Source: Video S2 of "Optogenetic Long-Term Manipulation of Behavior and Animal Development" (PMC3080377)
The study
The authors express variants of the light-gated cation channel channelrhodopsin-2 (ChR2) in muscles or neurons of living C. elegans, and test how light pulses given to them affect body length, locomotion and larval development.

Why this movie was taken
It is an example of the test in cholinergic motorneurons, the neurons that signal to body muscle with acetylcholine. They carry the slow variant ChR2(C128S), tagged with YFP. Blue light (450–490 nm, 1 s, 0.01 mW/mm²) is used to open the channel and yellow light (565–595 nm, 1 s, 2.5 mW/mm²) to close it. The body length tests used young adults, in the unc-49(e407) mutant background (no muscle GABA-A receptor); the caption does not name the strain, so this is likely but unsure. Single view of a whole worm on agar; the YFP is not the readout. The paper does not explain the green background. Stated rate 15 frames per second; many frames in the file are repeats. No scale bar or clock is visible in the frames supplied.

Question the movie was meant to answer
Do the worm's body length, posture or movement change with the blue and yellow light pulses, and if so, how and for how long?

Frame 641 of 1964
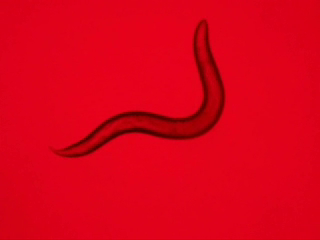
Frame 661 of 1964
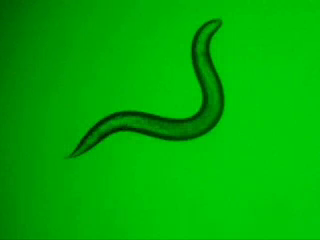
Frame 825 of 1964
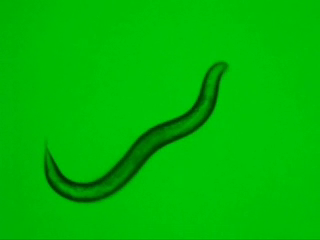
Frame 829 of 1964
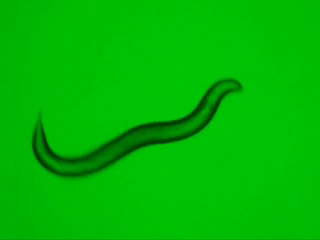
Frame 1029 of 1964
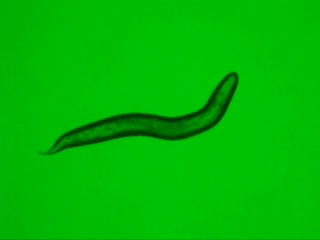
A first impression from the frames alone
Every release brings the worm back to the same point of the crawling cycle, suggesting the forced hold resets the phase of the wave. Seen: after each yellow pulse the body forms nearly the same shape, a deep bend to one side in the front half and an opposite bend in the rear (frames 617-641, 1173-1217, 1737-1793). The posterior postures just before the second and third blue pulses were different from this (841, 1401: tail bent to the same side as the later front bend). Inference: simultaneous motorneuron activation may erase the ongoing wave, and the circuit may restart from one preferred state, set by the held posture through stretch feedback or by a fixed side bias. Caution: the head was bent to the same side before all three pulses, and only three cycles are shown.

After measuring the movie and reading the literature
Similar shape after release, but no proven reset
In one worm, all three releases from a light-forced contraction gave a similar S-shape, but the front half was already at the same point of the crawling cycle before all three pulses, so the movie cannot show that the hold reset the wave.

A crawling worm passes bends from head to tail. Light opens a slow channel in its cholinergic motorneurons, the body shortens and the wave stops for about 8 s until yellow light releases it. The first reader saw the same S-shape after each release and suggested a reset of the wave.

What decides this, a pulse given at a different front phase, is missing from the movie. In 3 of 3 pulses the front half was at the same point of its cycle before blue light (r 0.93-0.99). So the movie can neither prove nor exclude a reset.

The shape match itself is real in 3 of 3 releases of this one worm. At 24-30 frames after yellow the curvature profiles correlate at 0.88, 0.89 and 0.99, against 0.09 for random crawling triplets, and survive two thresholds and a best-offset null. It is loose at the moment of release (0.74), and the tail differs in sign in one of three.

Through the hold, the bend at 25-45% of the body kept its sign and size in 3 of 3, while the head bend and rear bends were flattened in 3 of 3. On release that front bend deepened and an opposite bend stood behind it. The simplest reading is inheritance from a shared start. That the kept bend causes the restart phase, through descending coupling, is inferred.

Several measurements count against a strong version. Within-cycle front similarity is no higher than across cycles (0.90 vs 0.91). In cycle 2 the held front resembles the earlier front poorly (0.27). The front phase spread widened rather than narrowed, 9 to 32 degrees or more, which also speaks against a front reset. Rear shapes do converge (-0.39 to 0.94), but 8% of free triplets matched in front match as well in the rear, and mid-rear bends changed sign in only 2 of 3. The worm made the same shape at frame 293, before any light (r 0.90).

The muscle movie does not repeat it: mean r -0.35 at release; later the two forward releases agree (0.91), the backward one does not. The interneuron movie is no test.

The paper plots only body length. The nearest opened work measures phase responses to brief inhibition; phase reset by inhibition and posture kept after shrinkage in GABA mutants are also in print. What is left is a three-release hint in one worm. A pulse with the front bent the other way would settle it: inheritance predicts the mirror image; reset or side bias predicts the same shape.

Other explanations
1. Fixed side bias, anatomical or from uneven expression (about 20%). For: held front bend has the same sign in 3 of 3, held shapes agree (mean r 0.88). Against: the same sign was present before 3 of 3 pulses. Head curvature when free leans to the other sign (63% of frames), which is neutral for the body bend. Another study saw no side bias with all cholinergic neurons active.

2. True reset to one preferred state (about 15%). For: rear r -0.39 before, 0.94 after (P 0.03 unconditionally, 0.08 given a matched front); rear pre-to-post r near zero (-0.15 within, -0.06 across cycles). Against: front spread widened; front never sampled at another phase.

3. Coincidence in three releases (about 9%). For: n = 3, few independent bouts, loose match at release, conditional P 0.08. Against: unconditional P 0.002-0.007.

4. Timing lock as a contributor: pulses 2 and 3 follow release by a fixed interval, so a common restart could align them. Pulse 1 had the same front phase without any earlier light in the file.

5. Tracking or splice artefact (<1%): overlays, thresholds and direct viewing agree; filter changes lie outside the windows compared.

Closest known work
Nearest opened: PMC8560089 (Ji 2021; keyword passages): phase response to 0.1 s muscle inhibition in hundreds of worms; the head can straighten and 'continue the previous bend'. Same: phase after a perturbation. Differs: brief inhibition, all phases sampled. Left as new: behaviour on release from an 8 s whole-body excitatory hold, here only 3 releases.

PMC5780042 (Fouad 2018): 'frequency, and thus phase, was reset almost immediately after the first inhibitory stimulus', and coupling in both directions. Differs: rhythmic inhibition, swimming.

PMC7986531 (Deng 2021): GABA mutants including unc-49 shrink after touch and hold an unchanged posture for a period. Same: contraction with kept posture. Differs: touch; no restart phase in passages read.

PMC6173582 (AS neurons): all cholinergic neurons active gave deep bends without side bias. PMC6736843 (RIS): stop with frozen posture, then resumption, often by reversal.

Wen 2012 (proprioceptive coupling) is known only as cited in PMC5780042; not opened.

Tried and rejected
My first draft said the rear was erased and rebuilt in all cycles and that front/rear pairing after release is unlike free crawling. Both narrowed: mid-rear sign changed in only 2 of 3, the front-matched null gives P 0.08, and frame 293 shows the same shape before any light. The earlier median rear r of -0.24 in 27 front-matched free frames comes from few bouts and is not used as proof.

Whole-body principal-component phase: first two components hold 69%, not used. S3 midlines in coils discarded. Midlines under the third blue caption fail (caption overlaps the tail) and were excluded. First script failed. Dorsal and ventral sides could not be assigned.

